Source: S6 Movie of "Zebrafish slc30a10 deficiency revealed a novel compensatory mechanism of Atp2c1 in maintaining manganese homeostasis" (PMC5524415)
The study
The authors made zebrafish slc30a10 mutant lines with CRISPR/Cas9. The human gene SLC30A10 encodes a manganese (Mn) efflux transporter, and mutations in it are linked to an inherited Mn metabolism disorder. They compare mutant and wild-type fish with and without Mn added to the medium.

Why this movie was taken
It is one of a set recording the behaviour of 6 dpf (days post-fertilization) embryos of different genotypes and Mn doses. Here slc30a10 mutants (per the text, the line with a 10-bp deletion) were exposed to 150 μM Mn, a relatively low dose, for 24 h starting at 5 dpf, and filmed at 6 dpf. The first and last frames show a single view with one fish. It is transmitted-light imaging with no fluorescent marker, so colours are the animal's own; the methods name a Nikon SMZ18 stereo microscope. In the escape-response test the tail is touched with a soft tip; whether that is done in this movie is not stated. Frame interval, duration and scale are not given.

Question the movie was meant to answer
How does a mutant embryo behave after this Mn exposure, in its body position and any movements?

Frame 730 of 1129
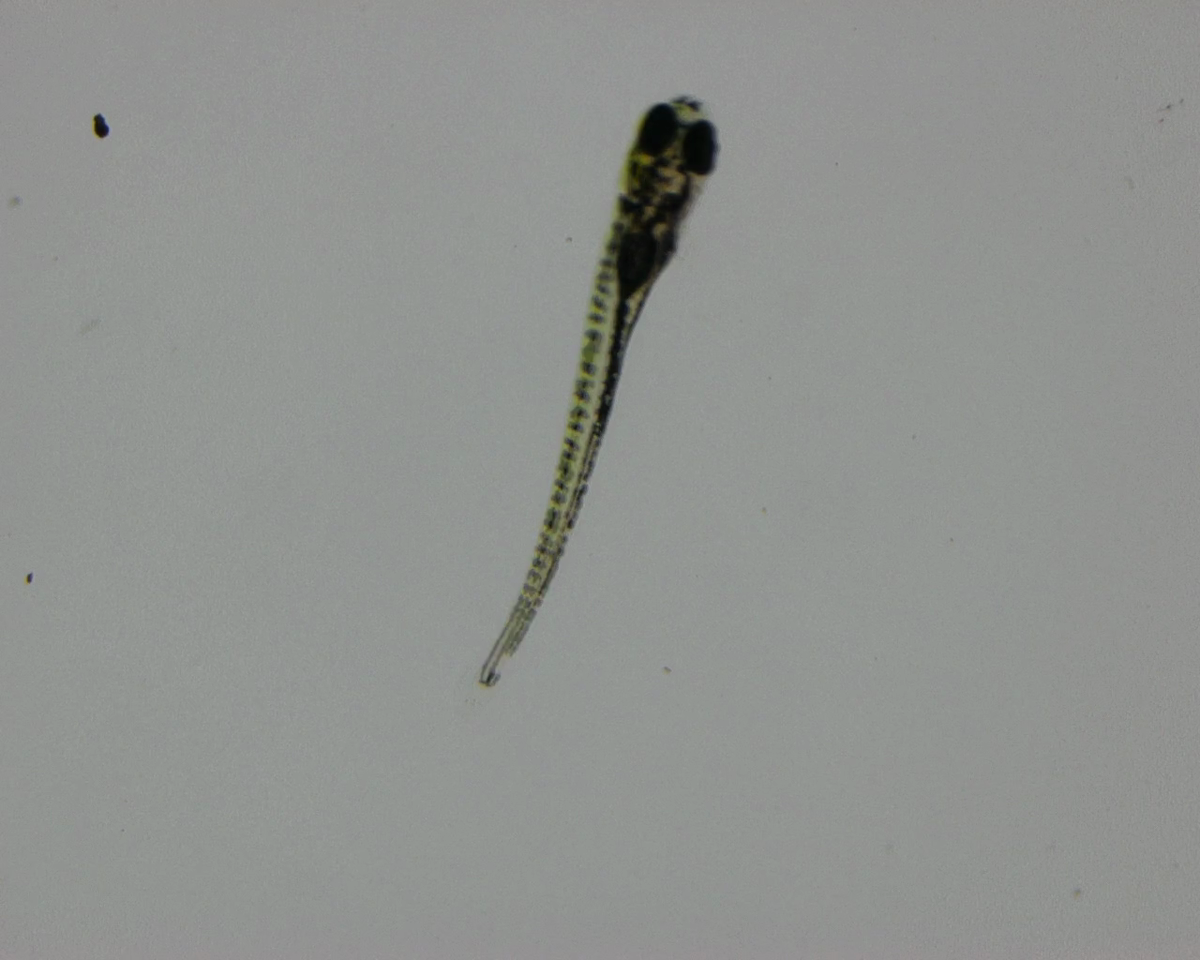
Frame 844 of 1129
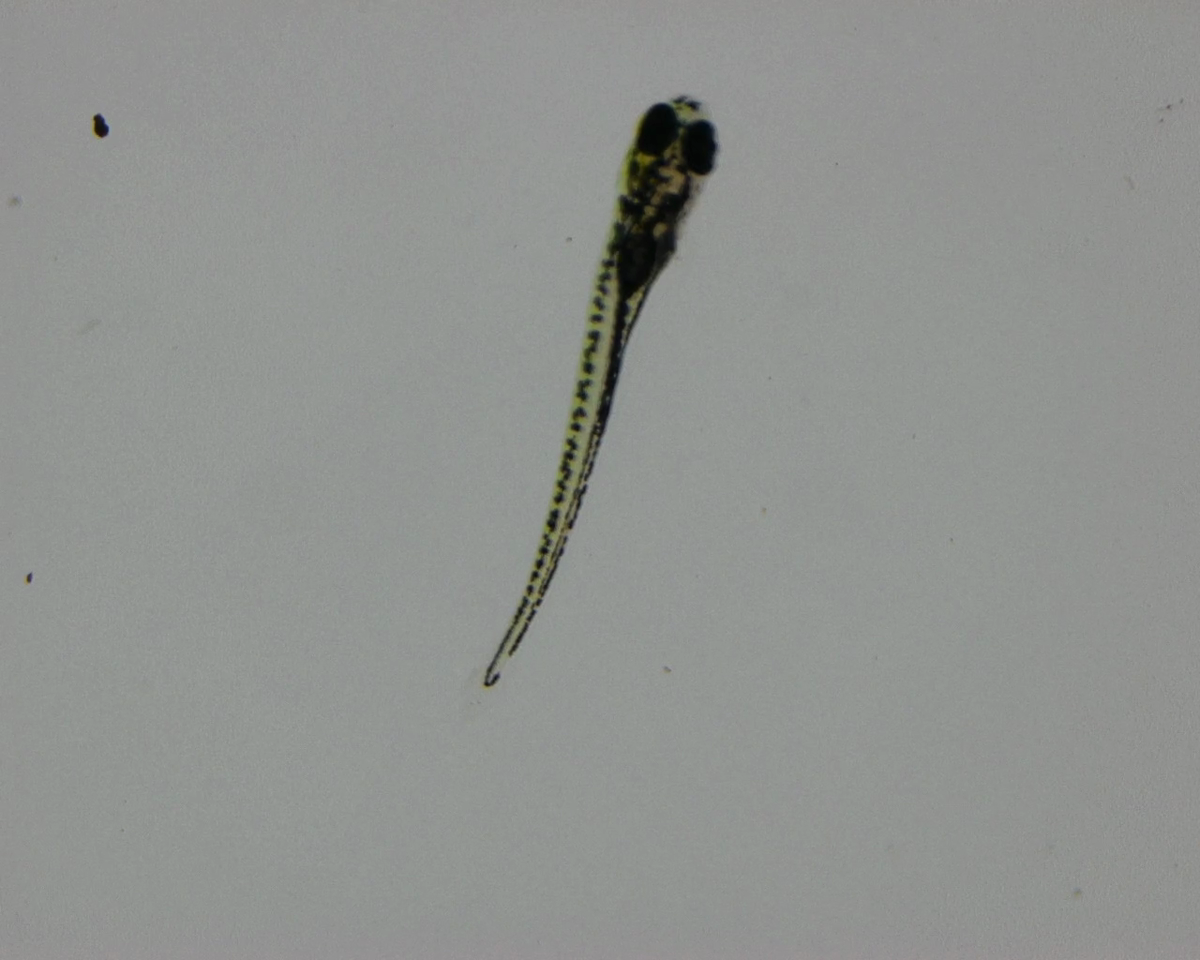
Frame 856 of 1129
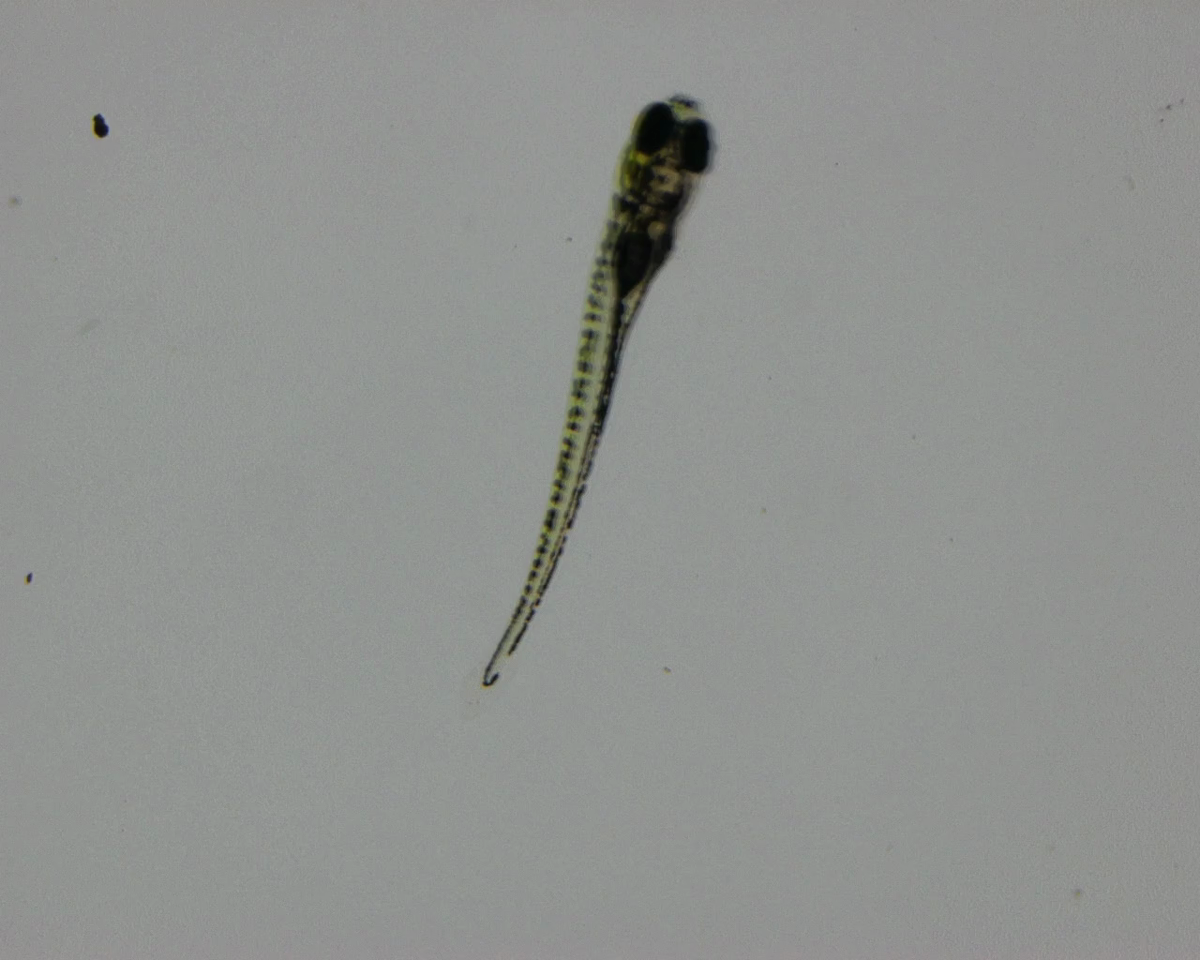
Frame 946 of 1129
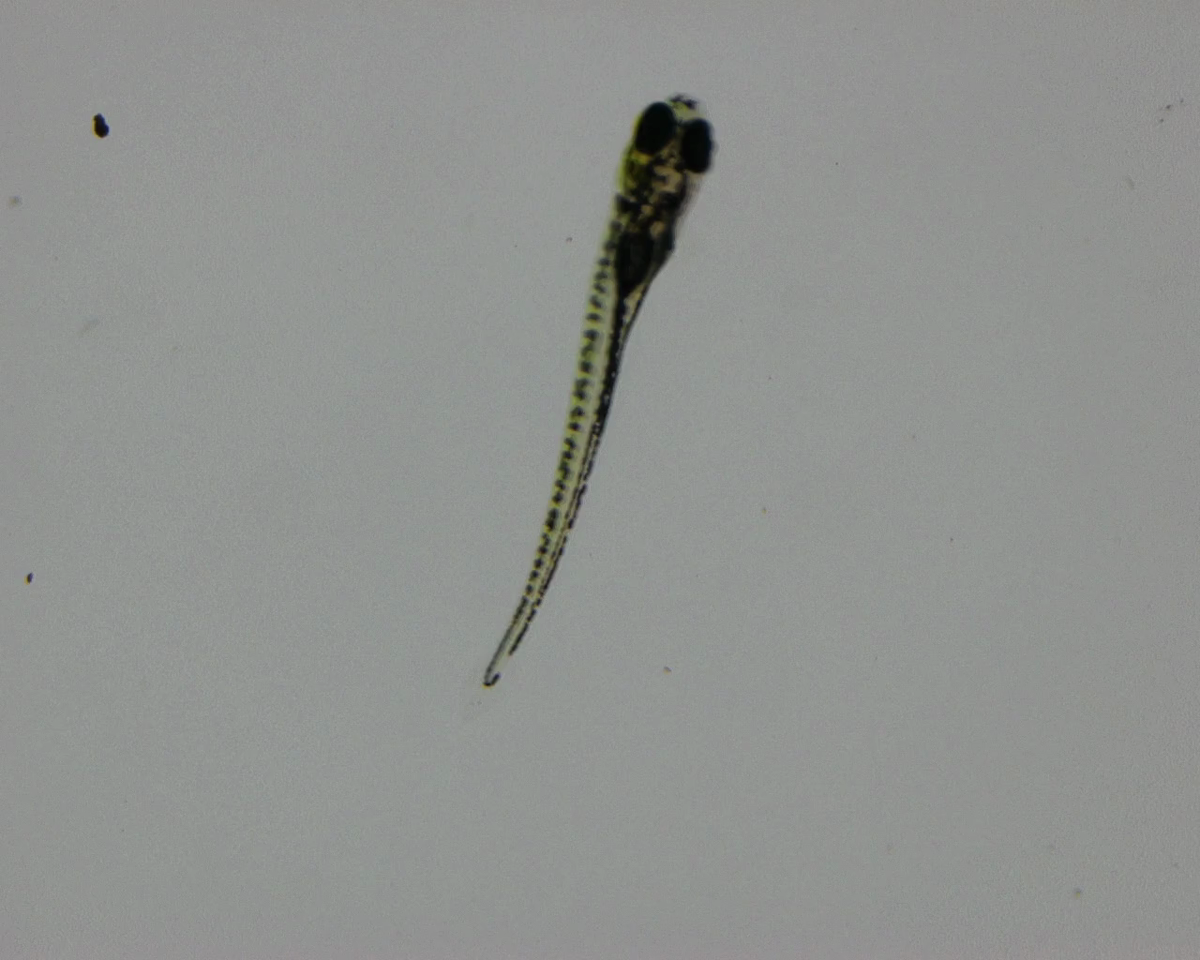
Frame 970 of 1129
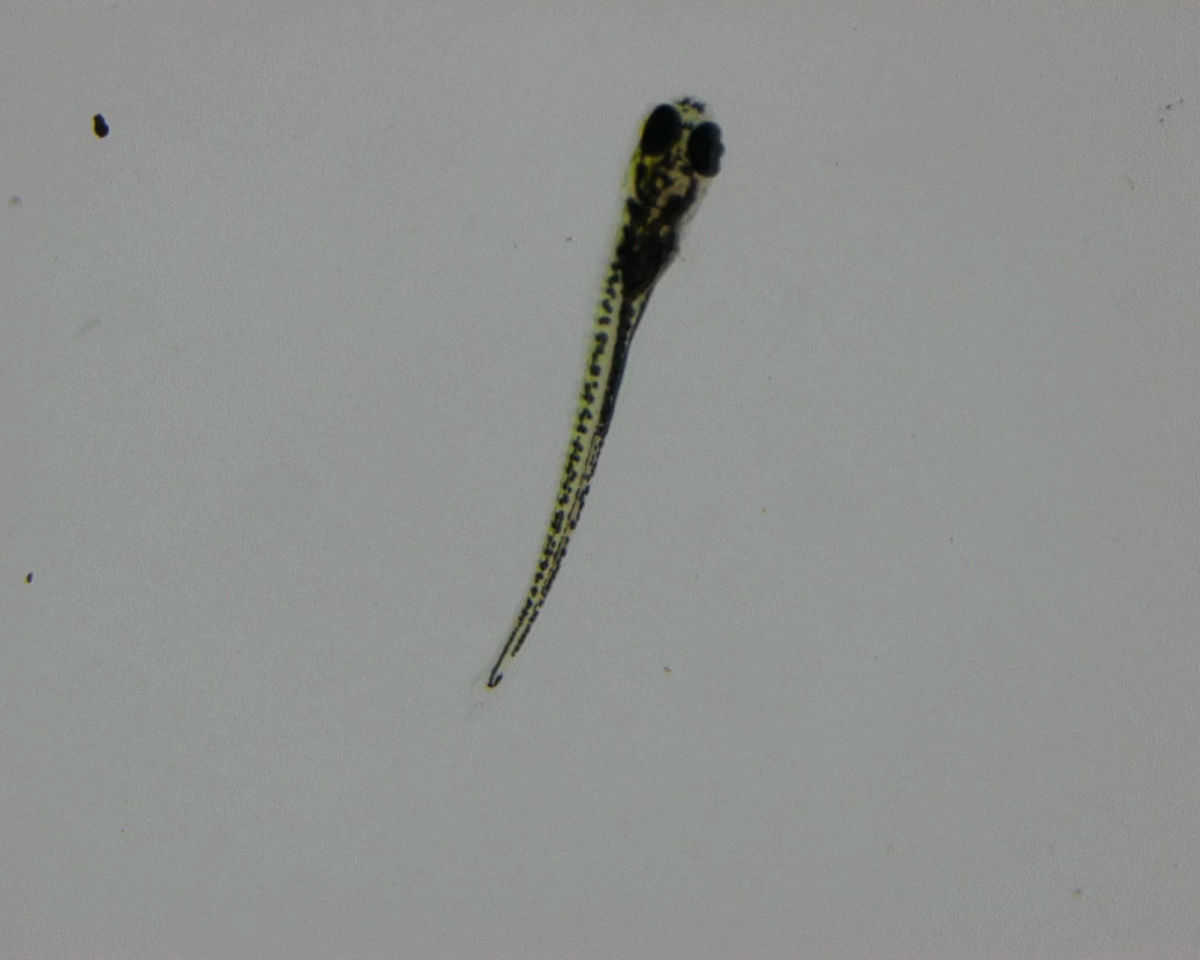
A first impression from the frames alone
Two partly raised postures are held, fade slightly, then are lost abruptly. Seen: the larva holds a more upright angle from soon after 730 to about 833-844, and again, with a dip near 991-1013, from about 950 to 1073. Each spell fades a little and then drops to the flank tilt within about one or two captured pictures (856, 1081). These drops are much faster than the slow returns after the rolls peaking near 263 and 355. A smaller raised spell (583-617) ends in a similar jump at 628. Inference: a slow slide followed by a snap suggests a threshold. It could be two mechanically stable body positions, postural muscle tone that suddenly lets go, or an opposing twitch. Sudden loss of sustained tone would be a more specific fault than general weakness. The background does not describe it.

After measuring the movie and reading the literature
Manganese-treated fish larva rights itself, then drops sideways
One zebrafish larva lacking a manganese exporter twice rolled partly upright and fell back onto its side, but only one of the two falls was a clean sudden drop, and because it rose as suddenly as it fell the film does not show a posture that gives way at a threshold.

A healthy larva keeps its back up. This one slc30a10 mutant, labelled 150 uM Mn, lies tilted towards its flank and repeatedly rolls partly upright. The first reader saw two raised postures that fade slightly and are lost abruptly, and suspected a threshold. The tests that would decide the cause, namely a second camera angle, muscle recording, paralysed fish and untreated or wild-type close-ups, do not exist here. Cause is therefore untested.

The film holds about 100 distinct pictures, each repeated and blended with the one before, at roughly half strength where the fish then stayed still. Removing the blend gives mostly sharp images. The multiple pigment rows at 1081 are mainly a blend. Debris stays still.

In the unmixed pictures, a clean hold-and-drop occurs in one of the two main spells. At 1081 the dorsal pigment row moves 9.25 px in one picture, against a median step of 1.75 px. At 855 a little over half of the loss came gradually over three earlier pictures. That spell was also interrupted at 741. The jump at 629 came after its spell had ended and rebounded at once. Steps above 2 px number 17 upwards and 16 downwards, and positions spread broadly. This does not look like a one-way collapse or a simple two-position switch.

At both main drops the head bends briefly relative to the trunk, with an opposite transient at the 947 righting. I favour jerky trunk bends on weak balance, at less than even odds. Against it, the bend measure strongly follows roll (r = -0.81), part of the 855 difference may be roll, the 1081 picture keeps some blur, and the 719-731 rise is less clear. Passive tipping remains a serious rival.

Neither testable companion shows the pattern (0 of 2). S10 before touch moves at most 1 px per picture; S9 moves up to 4 px per picture, but its width varies by only 2 px, so it shifts with little roll. Blending was not established in S9. Links to genotype or Mn cannot be tested.

One caution: S6 and S9, labelled 150 and 250 uM, share a pattern of dish specks, and S10 does not. They may show one animal, or a label may be wrong; neither is proven.

The paper already calls this movie tremor and postural instability. Mn-treated wild-type larvae floating sideways (PMC4213728) and roll-correcting body bends in normal larvae (PMC10006170) are published. What is left is the timing of rolls in one fish: a finer description of a known defect.

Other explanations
1. Passive tipping or buoyancy between resting positions (about 30%). For: slow relaxations after early rolls, larva stays in one place, bend readout confounded with roll. Against: positions spread broadly without two clear peaks, though no formal test was run; drops start and end at different values.
2. Sudden loss of sustained postural tone (about 20%). For: 1081 is abrupt after about 12 raised pictures. Against: 1 of 2 spells only; 855 is about half gradual; an overshoot that recovers is not expected from simple release.
3. Recording artefact or outside disturbance (about 5%). Blending and repeats are real and exaggerate blur, but cannot make a 9.25 px change that persists. Stage movement is excluded by still debris; a local water current was not excluded.

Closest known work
Nearest: PMC5524415 (source, opened by passages): same film, reports tremor and postural instability. Left as new: only the timing of the rolls in one fish.
PMC4213728 (opened by passages): wild-type larvae in 1 mM Mn float on their sides, with impaired neuromast mechanotransduction and long-duration motor bursts and tail bends. Same: Mn, lost balance, abnormal bends. Differs: wild type, higher dose; no roll trace in the passages read.
PMC10006170 (opened by passages): healthy larvae correct roll by a slight body bend near the swim bladder without swimming. Same: bend linked to roll. Differs: imposed tilts, no Mn; the bend direction here could not be compared.
PMC9227717 and PMC7874208 (search openings only): Mn locomotor defects in slc39a14 mutants; synj1 mutants cannot stay upright.

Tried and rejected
Principal components of trunk images as roll (mixes roll and sideways shift). Thresholded eye separation (segmentation switches when eyes merge or blur). First dorsal-peak detector in a check (locked to the window edge; replaced). Ghost rows at 1081 as tremor within one exposure: rejected, unmixing gives essentially one position. Two-state roll: no two clear peaks, no formal test. Bend direction against the published reflex: unresolved in one view. Fish identity between S6 and S9 from pigment: views differ too much. In S9 the blending slope was near 0.5 at only 1 of 8 large changes (0.40; the rest -0.23 to -0.72), so blending there is unproven although the same unmixing was applied; S10 was measured without unmixing, which would soften steps. S4 and S7 could not be viewed.

